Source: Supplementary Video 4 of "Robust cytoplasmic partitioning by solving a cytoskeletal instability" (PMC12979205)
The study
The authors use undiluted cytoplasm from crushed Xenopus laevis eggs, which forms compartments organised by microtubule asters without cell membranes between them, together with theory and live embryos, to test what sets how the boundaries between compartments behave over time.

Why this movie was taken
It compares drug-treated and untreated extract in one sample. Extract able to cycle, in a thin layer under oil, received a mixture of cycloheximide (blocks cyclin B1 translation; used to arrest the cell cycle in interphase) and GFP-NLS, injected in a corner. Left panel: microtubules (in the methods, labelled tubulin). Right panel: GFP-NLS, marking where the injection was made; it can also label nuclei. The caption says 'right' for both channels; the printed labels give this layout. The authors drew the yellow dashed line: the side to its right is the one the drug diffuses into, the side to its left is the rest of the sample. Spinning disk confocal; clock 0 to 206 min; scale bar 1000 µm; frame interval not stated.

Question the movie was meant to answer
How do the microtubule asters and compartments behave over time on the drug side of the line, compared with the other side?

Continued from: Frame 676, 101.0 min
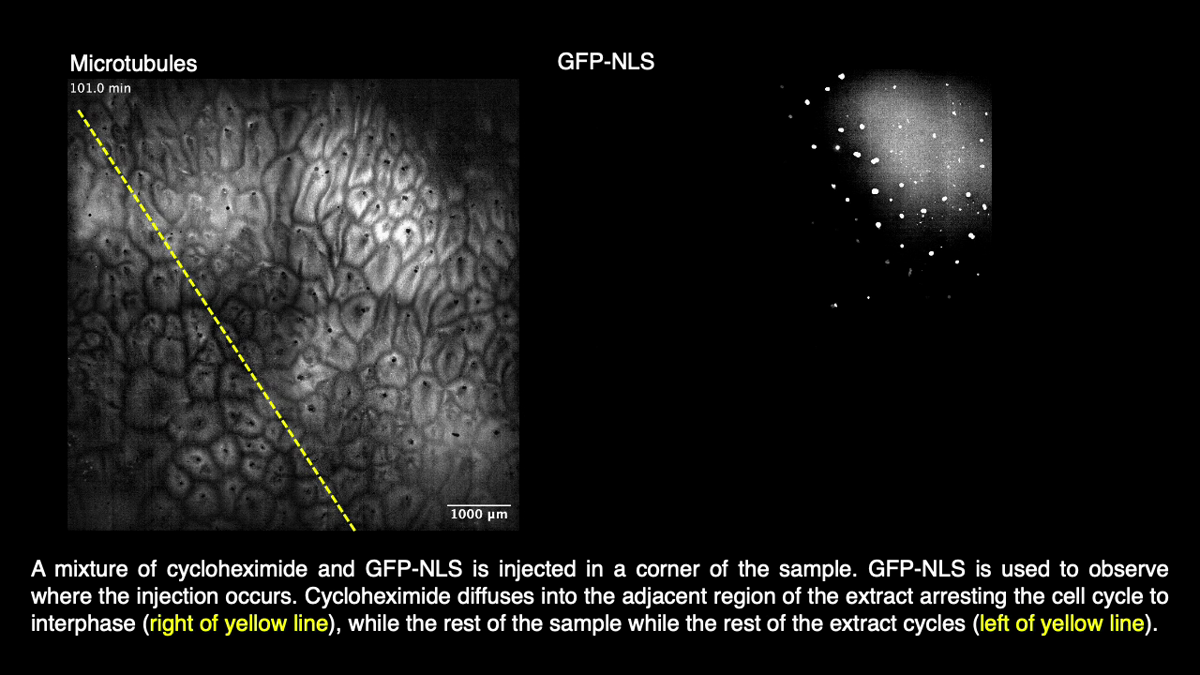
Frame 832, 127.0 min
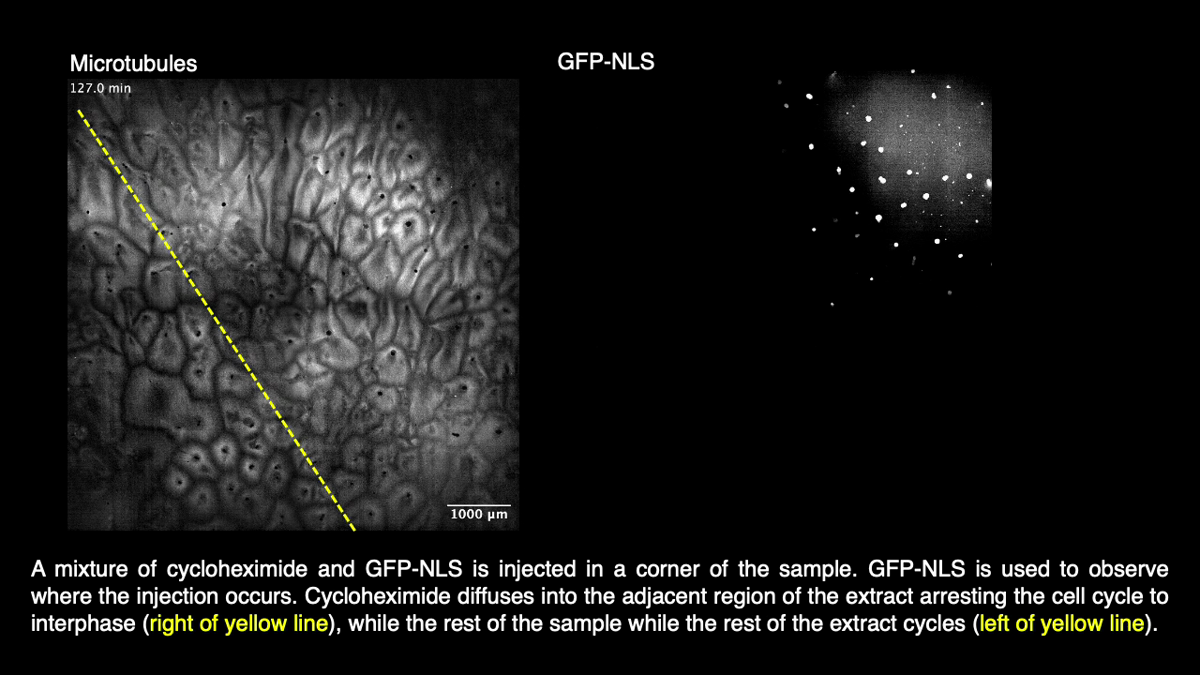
The arrested side remains in interphase, but more of its nuclei are losing their contents. Along the left rim of the injection, single GFP-NLS nuclei acquire a halo and then vanish or shrink: one from about 103 minutes, another near 114, and one of a touching pair at 118.5, whose partner survives. Nuclei near the edge of the field do the same, one at about 111. Each cloud fades within a few minutes, as expected if GFP-NLS escapes through a ruptured envelope and diffuses away. This is probably not mitosis, because neighbouring nuclei stay intact and no spindles appear around them. Overgrown envelopes, or forces from asters packing nuclei together, could be responsible. Fewer nuclei therefore cannot be counted simply as more merging.

Compartments on the drug side are still bordered, many large or elongated, with no sudden collapse. Drift slows to roughly 100 to 200 µm.

Left of the line, most asters also stay in interphase, some with very large territories. The exception is the corner farthest from the injection: its spots multiply to nine or ten by about 111 to 114 minutes, then fade as small asters spread around them by 120 to 124, a local third mitosis roughly 50 minutes after the second there. The extract can therefore still cycle at this age, and spreading cycloheximide becomes the likelier reason why the rest of the left side has stopped.

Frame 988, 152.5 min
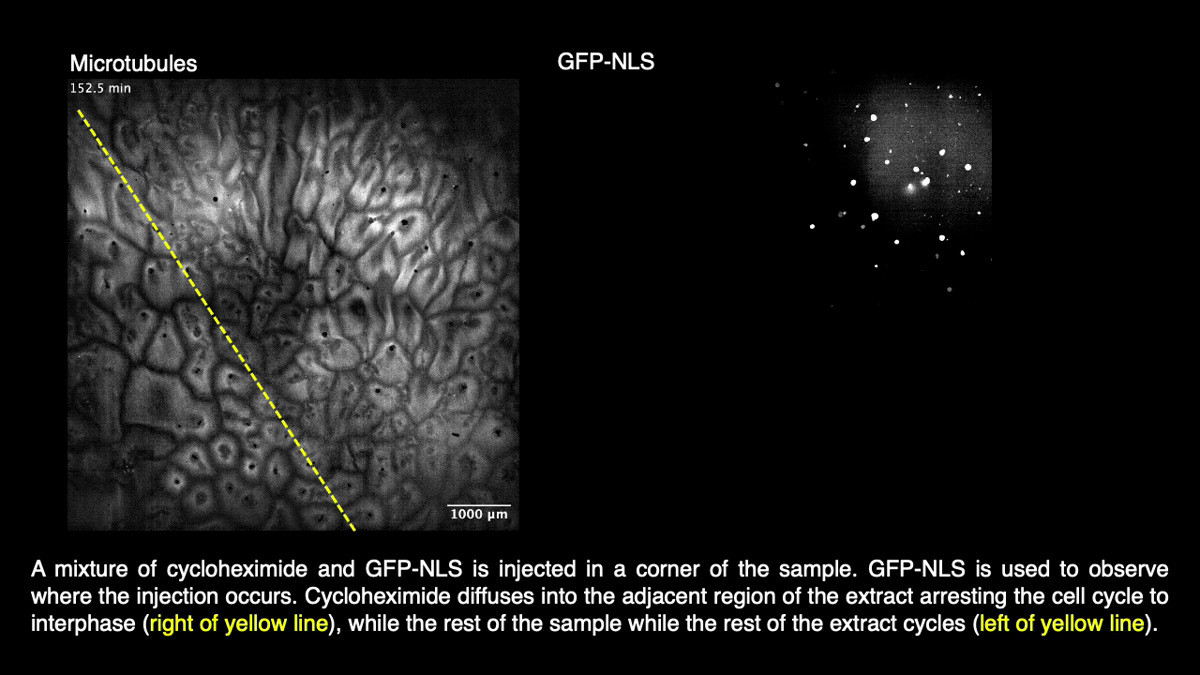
The drug-side compartments outlast their nuclei: envelopes keep failing, yet most territories stay bordered. At the injection's left side, a nucleus flares with a GFP-NLS halo near 135 minutes and two clouds lie side by side near 139.5. These have dispersed by about 144, and another appears by 152.5. Bright nuclei are now clearly fewer, but no spindles form, so rupture still fits better than mitosis.

Coarsening remains slow and patchy. Among the bright asters near the injection, a small aster squeezed between two larger ones loses the seam on one side between about 133 and 148 minutes and joins that neighbour's tubulin-rich territory, probably a local merger; a tubulin-poor gap to the other large aster remains. Elsewhere tubulin-poor borders remain, many around stretched compartments, so any invasion has not swept across the sheet.

Left of the line, the large polygons and smaller rounded asters keep their places and borders, again without mitosis. Their first two mitoses were about 40 minutes apart, and more than 80 minutes have passed since the second. In the corner that divided around 100 to 120 minutes only one small cluster of bright tubulin spots appears, from about 134 minutes, without a new wave. Nearly all of this side has therefore slowed or stopped too, through spreading cycloheximide or ageing extract, and it no longer provides a cycling comparison.

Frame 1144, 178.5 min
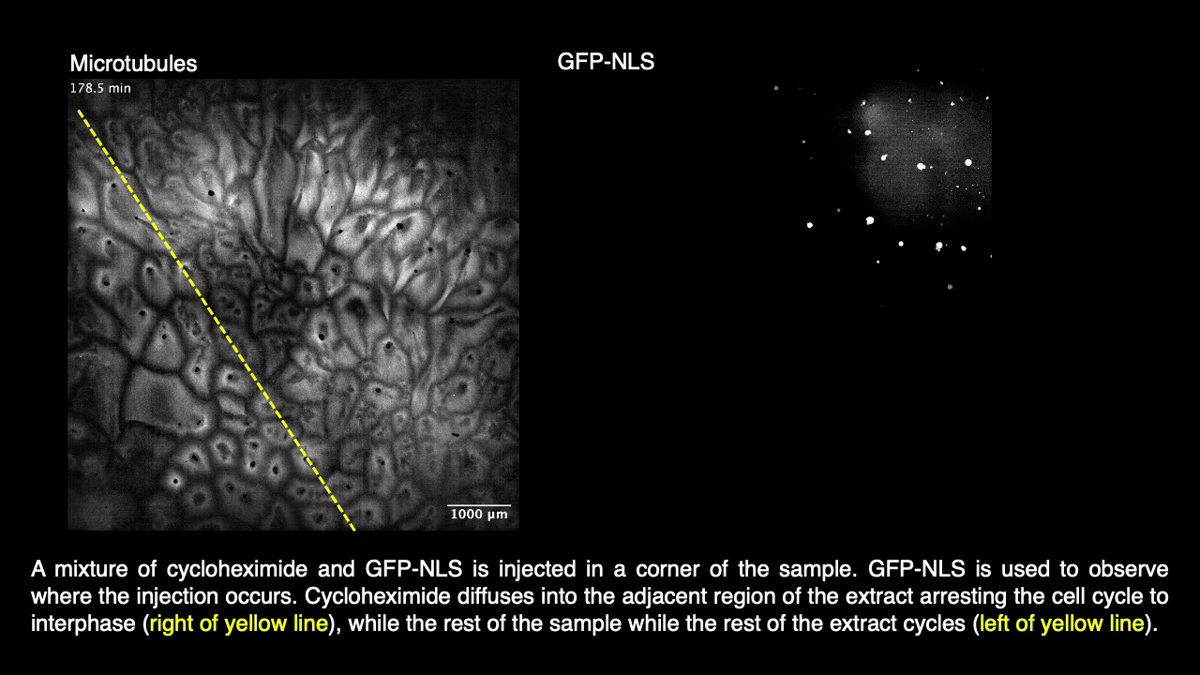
The drug-side cytoplasm keeps coarsening slowly, through local aggregation rather than a sweeping collapse. Below the injection, a small GFP-NLS nucleus closes roughly 250 to 300 µm on a larger one until they touch, and two nuclei within the patch also move together. Dynein-driven transport through a weakened border could do this, though flow remains possible. The earlier bridge between two bright asters persists without a clear seam, supporting a local merger.

Nuclear envelopes still fail. A nucleus at the patch's left rim disperses by about 170 minutes, and another above it brightens around then, becomes a cloud by 174 and fades by 178.5. No spindles accompany these losses.

Most tubulin-poor borders survive, more than two and a half hours after this side's last visible mitosis. Large stretched compartments near the injection partly reflect continuing flow. Left of the line, the same polygons and rounded asters persist, also without mitosis, so their stability no longer tests the effect of cycling.

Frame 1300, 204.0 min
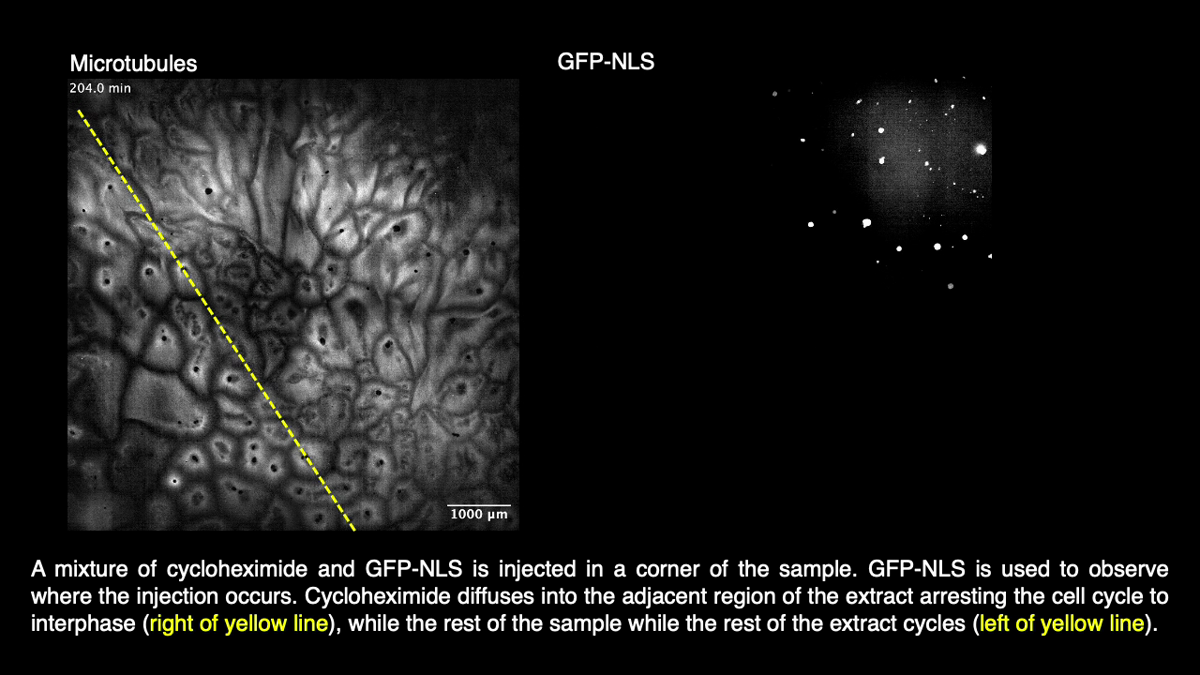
The drug-side cytoplasm stays in interphase to nearly the end of the recording, with its compartments almost frozen while its nuclei keep failing. Within the injected patch, a bright GFP-NLS nucleus flares by 182.5 minutes, becomes a cloud by 186.5 and is largely gone by 191. Another, near the edge of the field, swells and gains a halo at 204, probably the start of the same envelope rupture. No spindles accompany either event.

Some nuclei in the patch shift 200 to 300 µm while those below it barely move, so transport or flow is now local. The touching pair below the injection appears as a single spot by about 191, through fusion, overlap or loss of the smaller nucleus. The two bright asters that had joined near the injection do not stay one: a tubulin-poor gap opens between them from about 190 minutes, leaving a shrunken remnant without an obvious nucleus, so a faded seam need not be a permanent fusion.

Tubulin-poor borders still enclose most territories, though some are faint. More than three hours of interphase has thus brought uneven coarsening and local mergers, without complete collapse. The left side is equally static, so its earlier mitosis, around 39 to 75 minutes, gives the clean contrast: borders redrawn there, old ones kept and slowly eroded here.

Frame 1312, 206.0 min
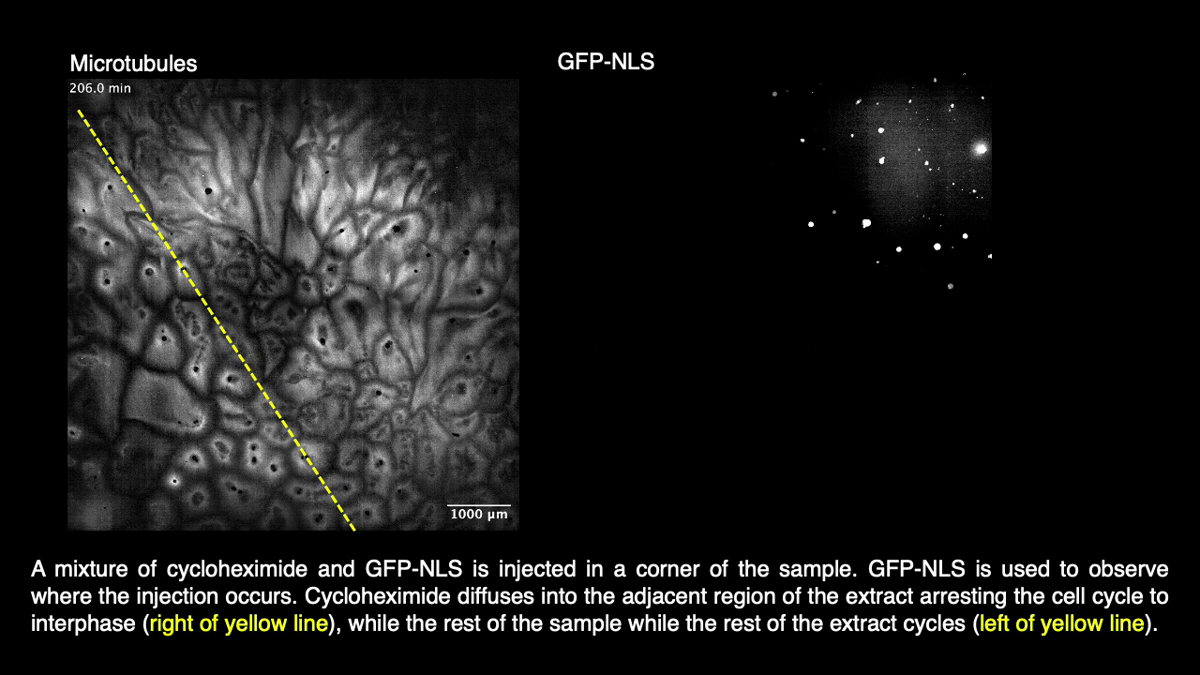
The rupture that began at 204 minutes continues: the nucleus at the edge of the field keeps leaking GFP-NLS into the cytoplasm, its halo spreading and softening over two minutes while neighbouring nuclei stay compact. This supports local failure of one envelope, since a mitotic wave would probably open neighbouring nuclei together and rebuild the microtubules around them.

The microtubule compartments show no measurable change on either side of the line. Their tubulin-poor borders persist, including faint ones around the stretched drug-side asters, so any remaining invasion or fusion is too slow to see over this interval.

The recording therefore ends with the arrested cytoplasm still partitioned, though coarsened and unevenly merged. Slow erosion without a mitotic reset remains the likeliest reading, but flow, failing nuclei and ageing extract could contribute. The left side, also static, cannot separate these causes this late.

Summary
Each microtubule aster organises a territory of cytoplasm, bounded not by a membrane but by a tubulin-poor zone where neighbours meet. Mitosis dissolves this pattern and mitotic exit rebuilds it, normally driven by cyclin B1 synthesis and destruction. The first short spindles appeared by 2–2.5 min, just before the injection arrived at 3 min, and the drug side still completed that mitosis, probably on existing cyclin: spindles throughout by about 6 min, twin asters by 9.5–13, a continuous sheet by about 17.5–22. Nuclei beside the injection then imported GFP-NLS from about 26 min. Left of the line, a second mitosis began around 39–41 min and compartments were largely rebuilt by 65–68. It reached up to about 1 mm past the line and came late near it, while the rest of the drug side stayed in interphase. Its compartments then coarsened slowly, and some nuclei came together between about 70 and 101 min. From about 90 min, single nuclei lost GFP-NLS, probably by envelope rupture. Most territories remained bordered at 206 min. Only the corner farthest from the injection went through a third mitosis, at about 99–124 min.

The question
The movie answers partly. On the drug side, compartments persist through more than three hours of interphase but become fewer, larger and less regular: their typical spacing below the injection grows by roughly a third, from about 0.20 mm at 22 min to 0.28 mm at 204. Nuclei joining inside one outline (75–95 min) and a seam that fades by about 148 min, though a gap later reopens there, suggest local aster invasion and fusion, without complete collapse. This agrees with the study's wholly arrested extract (Supplementary Video 5), where asters are reported to invade and nuclei gather into clusters within a few large territories. Left of the line, mitosis dissolves the old borders and redraws them with many small compartments (39–75.5 min), the clearest contrast. This fits borders that erode slowly unless the cycle resets them. However, microtubule invasion is not resolved, flow stretches the asters, and most of the left side stops dividing and also coarsens, so the late frames no longer compare arrested with cycling cytoplasm.

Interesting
1. Nuclei fail one at a time, from about 90 min to the end, while neighbours stay intact. Overgrowth or aster forces could rupture envelopes. Apoptosis is possible, but in other egg extract it spreads as a wave at about 30 µm/min [PMC11237086], and no sweep from nucleus to nucleus is evident here. I am fairly sure of the leakage, unsure of its cause. Test: image a membrane or lamin marker with a caspase sensor, and inhibit import or dynein.

2. Most of the left side stops after its second visible mitosis, despite an earlier interval of about 40 min. The study's untreated cycling extract (Supplementary Video 2) keeps dividing about every 40 min for more than four hours, and here the corner farthest from the injection still divides a third time. Both favour spreading cycloheximide over simple ageing, though extracts differ. Test: inject GFP-NLS without drug, and follow a Cdk1 activity sensor at increasing distances.

3. The injected patch and the cytoplasm beside it drift toward the top edge by roughly 2 mm in total, mostly before 100 min, and nearby compartments lengthen. Asters, organelles and F-actin move together as one gel in other egg extract [PMC7759381], so the sheet may transmit force, perhaps from actomyosin contraction, or may simply be carried by flow under the oil. The drift is clear, its origin a guess. Test: track inert beads with and without actin or dynein inhibitors.

